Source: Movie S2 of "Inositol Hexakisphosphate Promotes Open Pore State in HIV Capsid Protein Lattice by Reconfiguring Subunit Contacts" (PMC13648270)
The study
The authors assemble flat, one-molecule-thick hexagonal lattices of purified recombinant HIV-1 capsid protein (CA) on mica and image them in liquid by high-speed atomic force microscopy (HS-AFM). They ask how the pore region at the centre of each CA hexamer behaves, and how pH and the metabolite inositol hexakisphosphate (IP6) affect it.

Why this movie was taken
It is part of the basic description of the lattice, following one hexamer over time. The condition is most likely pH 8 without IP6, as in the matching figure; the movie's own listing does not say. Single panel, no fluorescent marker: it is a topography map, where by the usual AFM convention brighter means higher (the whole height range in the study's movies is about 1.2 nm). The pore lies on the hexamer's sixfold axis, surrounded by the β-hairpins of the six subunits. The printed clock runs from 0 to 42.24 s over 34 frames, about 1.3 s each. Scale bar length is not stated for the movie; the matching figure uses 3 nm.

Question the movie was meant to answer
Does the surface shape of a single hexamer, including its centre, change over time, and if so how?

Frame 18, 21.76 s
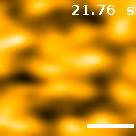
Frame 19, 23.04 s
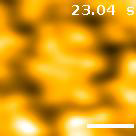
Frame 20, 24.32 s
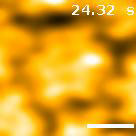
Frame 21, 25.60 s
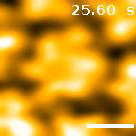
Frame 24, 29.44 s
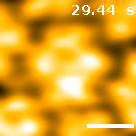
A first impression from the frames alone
One half of the hexamer changes from mostly low to mostly raised for about 15 s, far longer than the one-frame turnover of individual peaks. Seen: this half is low or smooth at 15.36 and 17.92-20.48 s and carries only weak rises in most earlier frames (16.64 s is an exception, when the main summit lies on it). A ridge appears there at 21.76 s. Rises, ridges or shoulders then sit on this half in nearly every frame to 38.40 s, although their exact summits move. By 40.96 s the half is low again, and at 42.24 s it has a curved ridge. The notes stress that patterns are forgotten within a frame, so a slow bias of one half would be a second, slower time scale. Inference: neighbouring subunits could share a seconds-long bias, from a hexamer tilt, an altered mica contact or coupled N-terminal domains, with fast loop motion on top. Two neighbours on the same side are also taller from about 23 s, so slow tilt, plane levelling or tip change is a serious alternative. The gap on that side still becomes deep at 25.60 and 33.28 s, so a uniform lift of that part of the image is not enough.

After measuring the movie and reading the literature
Apparent half-hexamer lift is shared with its surroundings
In one movie, one half of a single HIV capsid-protein ring looks taller for five frames rather than the claimed fourteen, but the same image rows on both sides of the ring brighten by at least as much, so the movie does not show that this half moved by itself.

First, what could not be tested: raw heights before levelling, a rotated scan direction, and the wider field during the event. Movie S1 stops at frame 18, and the rise is in frames 20-24. Everything below concerns one event in one hexamer.

The claim was that one half of a capsid-protein hexamer changes from low to raised for about 15 s, a slow movement beneath the fast flicker of its peaks. The pixels show a shorter change. The lower-minus-upper difference is -6 grey units in frames 1-19, +14 in frames 20-24 and -2 in frames 25-31. Removing the five frames leaves no window (p 0.70), and only 8 of 14 claimed frames have the lower half higher. A sustained 10-unit step would mostly have been found; a 5-unit step often not.

The deciding question was whether this half moved alone. In the same rows, lower-minus-upper rose 28 units on the left flank and 25 on the right, against 20 in the hexamer, and 24 in the gaps. Subtracting the flanks leaves -6 (p 0.37); correcting row by row leaves -7 (p 0.30). Of 48 patches in the lower rows, 96% brightened. The frame as a whole also brightens.

Several measurements point the other way. The lower part of the ring rises more than its surroundings (35 against 19), though the upper part does too (12 against 2). A two-flank regression leaves 13 units. The flanks barely follow the hexamer outside the event and stay raised afterwards. Without registration the scan chooses frames 11-18. I therefore put a mainly shared rise at 0.65, not higher. Its cause is untested: the videos were flattened, so levelling is plausible, but a real deformation of the patch would look alike.

Slow memory was sought and not found. The six-sector pattern is forgotten in one frame (0.04), and in S1 16 hexamers pooled give 0.00 for the half difference in frames 1-18. This agrees with the paper's 'uncorrelated' lobes.

Timing is itself uncertain: 18 of 18 S1 frames match the same-numbered S2 frames, yet S1's clock skips 10.24 and 19.20 s. Which clock is right is unknown.

The text, supplement pages 4-6 and 20 and the literature opened contain no half-hexamer bias; main Figure 2 was unavailable. Nearest is CorA's asymmetric states; cryo-EM shows static tilt between CA hexamers. Nothing new is established.

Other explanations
1. Real tilt or lift of this hexamer half for five frames. For: permutation p 0.001-0.003 before control; lower-hexamer patches rise 34.7 against 18.8 outside; regression residual 12.9. Against: flank subtraction leaves -6.1 (p 0.37), row correction -7.4 (p 0.30), and upper-hexamer patches also exceed their surroundings. About 0.12.
2. Real deformation of the lattice or mica contact raising several hexamers together. For: lower-left neighbour rises with the hexamer. Against: gaps rise too. Cannot be separated from levelling in flattened video; part of the 0.65 shared share, perhaps 0.1.
3. Noise with slight memory, or a registration effect. For: AR(1) nulls with rho 0.2-0.5 give p 0.05-0.31; unregistered frames choose window 11-18. Against: in the fixed window 20-24 the rise is the same unregistered (20.0, p 0.0008). About 0.15.
4. Lift of the whole ring, both halves, relative to surroundings. For: 12-35 against 2-19 units. Would not be a half bias. Remaining 0.08, untested statistically.

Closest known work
PMC13648270 (opened): the same recording; uncorrelated lobes and a central bulge. Same: rapid independent lobe changes. Differs: no claim about a half.
PMC6927688 (opened): HS-AFM of CorA pentamers with asymmetric raised-subunit states and dwell times over many molecules. Nearest by phenomenon; different protein and trigger.
PMC10120081 (opened): cryo-EM of HIV CA; hexamer-hexamer tilt and twist vary, with neighbouring angles differing by up to 30 degrees. Same: tilt is structurally possible. Differs: static, between hexamers, no time course.
PMC10160977 (opened, keyword passages only): static CA lattice structures; nothing on time-dependent tilt found.
Left as new: nothing established.

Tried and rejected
Fourteen-frame window: not supported once frames 20-24 are removed.
Other split axis (p 0.0003): found by free search, coincides with general brightening; not followed up.
Global plane-slope correction: left part of the rise (-2.9 to +4.9).
One-flank-series regression: p 0.22; two-flank regression leaves 11-12.9 units. Replaced as main control by direct subtraction and row correction, because regression on noisy flanks under-corrects; direct subtraction may over-correct, since D and flanks correlate weakly outside the event.
S1 mean-height memory 0.29 falls to 0.05 without the shared component.

